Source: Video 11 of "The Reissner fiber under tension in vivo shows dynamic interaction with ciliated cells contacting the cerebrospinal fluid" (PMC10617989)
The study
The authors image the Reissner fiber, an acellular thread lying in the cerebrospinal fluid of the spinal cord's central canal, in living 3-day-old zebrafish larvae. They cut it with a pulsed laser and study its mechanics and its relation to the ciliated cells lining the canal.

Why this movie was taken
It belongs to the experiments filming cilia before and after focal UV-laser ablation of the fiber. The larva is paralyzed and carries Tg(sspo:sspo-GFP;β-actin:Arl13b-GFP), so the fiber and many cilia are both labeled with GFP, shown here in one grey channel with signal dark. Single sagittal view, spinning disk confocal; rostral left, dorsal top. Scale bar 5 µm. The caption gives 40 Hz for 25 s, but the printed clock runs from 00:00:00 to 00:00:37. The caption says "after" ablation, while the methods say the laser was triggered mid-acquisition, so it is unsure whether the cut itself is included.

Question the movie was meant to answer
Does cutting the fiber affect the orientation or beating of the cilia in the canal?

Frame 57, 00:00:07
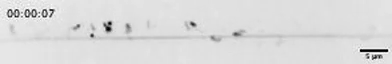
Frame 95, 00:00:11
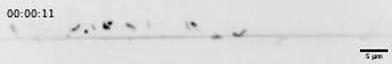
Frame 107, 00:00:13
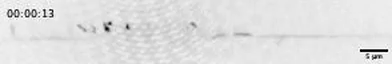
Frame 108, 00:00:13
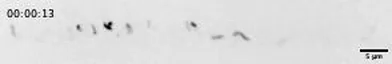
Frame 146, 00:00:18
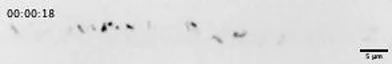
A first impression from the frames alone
A cilium touching the fiber switches from apparently slow to fast cycling when the fiber goes. Frames: from about frame 26 to the cut this cilium changes slowly, alternating between a spindle along the thread and a shallow cup beneath it. From frame 108 it cycles about every three frames, with roughly doubled free-end excursion until about frame 195. The rooted and most rostral cilia keep their sweeps. Inference: fiber contact may limit amplitude or set beat frequency. Aliasing offers a specific alternative to true slowness: if sampling was 40 Hz, near-standstill means a beat near 0 or 40 Hz, while a three-frame cycle fits about 13, 27 or 53 Hz. A real frequency jump on unloading is therefore possible, not only a wider stroke. A spontaneous switch or laser heating would also fit, with n = 1.

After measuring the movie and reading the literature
Cilium touching the fiber changes rhythm when cut
In the same frame step in which a laser cuts the thread in one zebrafish's spinal canal, one cilium lying against the thread abruptly changes its apparent beating rhythm, but without a sham cut and with too few frames per second the cause and the true beating speed cannot be read.

What cannot be tested here comes first: there is no sham pulse, no second cut larva with labeled cilia and no unthinned recording. One measurement also speaks against a pure contact effect: two cilia off the fiber shifted too.

The cilium lies against the Reissner fiber about 12 um caudal to the laser site. In frames 35-106 it seems to drift between a spindle along the fiber and a cup below it. From the first frame after the cut it flips every two to three frames, to the end of the movie. Its main apparent rate goes from 0.02 to 0.31-0.36 cycles per frame. Successive images are alike in all 8 twelve-frame blocks before and unlike in all 16 after. The jump at the cut exceeds every other in this cilium at three window lengths, and none of 20 regions in uncut Video 10 reaches it. Within the movie it is 1 of 7 regions, and 1 of the 2 cilia on the fiber.

Several details weaken the first reading. The stroke widens about 1.5-fold, not twofold, was as wide in frames 1-25 with the fiber intact, and ends smaller than before the cut. The cilium was not slow at the start: about a third of its power was already fast in frames 1-36. The most rostral cilium, a dorsal one and the neighbour on the fiber shift the same way by about half as much; two near the pulse do not.

The clock gives eight frames per second, and companion movies match the Fig. 3 time labels at 125 ms per frame. The movie is thus probably every fifth frame of a 40 Hz recording, so the 13/27/53 Hz arithmetic does not apply. With even sampling, the beat changed by at least about 2 Hz or a stalled cilium resumed. Faster, slower and released all fit.

The best reading, at somewhat under even odds, is that losing the fiber changed this cilium's beat by contact or local flow. A laser effect, a change of frame spacing at the pulse, and chance remain.

The source paper already reports frequency changes after ablation, up in some fish and down in another with no mean effect, and suggests contact may reduce beating. Fiberless mutants show no obvious motility defect. Load slows some cilia, but trapping the tip barely changes frequency. What is left as new is one precisely timed example, worth re-checking in the raw 40 Hz files sorted by contact.

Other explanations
1. Laser effect (heat, light, pressure) rather than fiber loss. For: four other regions shift the same way in the same step; no sham. Against: C2 and C3, about as near the pulse, do not shift; T stays altered for 24 s by the clock, longer than heat should last (inference). 0.25.
2. A change of frame spacing at the pulse (skipped or delayed frames), which would shift aliases without any biology. For: the shared direction in five of seven regions. Against: the clock stays regular and C2 and C3 hold their pattern, but a printed clock does not prove even sampling. 0.1.
3. Chance spontaneous switch. For: T and others drift; N changes by up to 0.75 away from the cut. Against: nothing as large in this movie or in 20 Video 10 regions. 0.1.
4. Display artefact (fiber overlay, focus, repeats). Against: survives fiber subtraction; cilium intensity stable (2064, then 2035); no still frames. <0.05.
Remaining about 0.1: indirect effects of the cut such as altered canal flow or focus not separable here.
SEPARATE QUESTION, true slowness: about 0.35 that the cilium was really held or slowed before the cut, about 0.65 that slowness is mostly strobing. Phase rotation before the cut (-0.024 cycles/frame, 42% positive) does not decide. If the frames were consecutive 40 Hz frames (about 0.1), true slowness would be more likely; the punctum's small steps (0.16-0.25 um) mildly favour that, Fig. 3 timing opposes it.

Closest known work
NEAREST: PMC10617989 (source, opened): same experiment; already reports frequency changes after ablation, up or down by fish, and suggests contact may reduce beating. Left as new: the within-one-frame timing in one fiber-touching cilium, and the inferred 5-fold thinning of Video 11.
PMC6089837 (passages opened): fiberless scospondin mutants show no obvious cilia defect in length, orientation or motility at 30 hpf, filmed at 17 Hz. This speaks against a large lasting effect on cilia generally; differs in being chronic, younger and not contact-sorted.
PMC6989091 (passages opened): central-canal cilia at 30 hpf beat at up to 45 Hz, others near 13 Hz with irregular patterns; makes aliasing expected; no fiber cut.
PMC6197291 (passages opened): viscosity lowers isolated tracheal cilium frequency (4.9 to 3.0 Hz) and amplitude modestly; under optical trapping frequency differed only slightly, which is evidence against a strong tip-load effect on frequency.
PMC10513282 (passages opened): SCO-spondin/Wnt5a and ependymal beating in the third ventricle; secretory, not acute mechanical.

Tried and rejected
A constant beat with even sampling: rejected, because the alias itself changes and stays changed; uneven sampling at the pulse is not excluded. Fiber overlay: rejected by fiber subtraction. Consecutive 40 Hz frames: judged unlikely. Punctum diffusion as a clock: ambiguous, mildly against 8 frames/s. Phase rotation as a test of true slowness: undecided. Doubled excursion and unchanged other cilia: not supported. First whole-region spectra for C3 and C4 were contaminated by a drifting punctum; tighter regions used later.

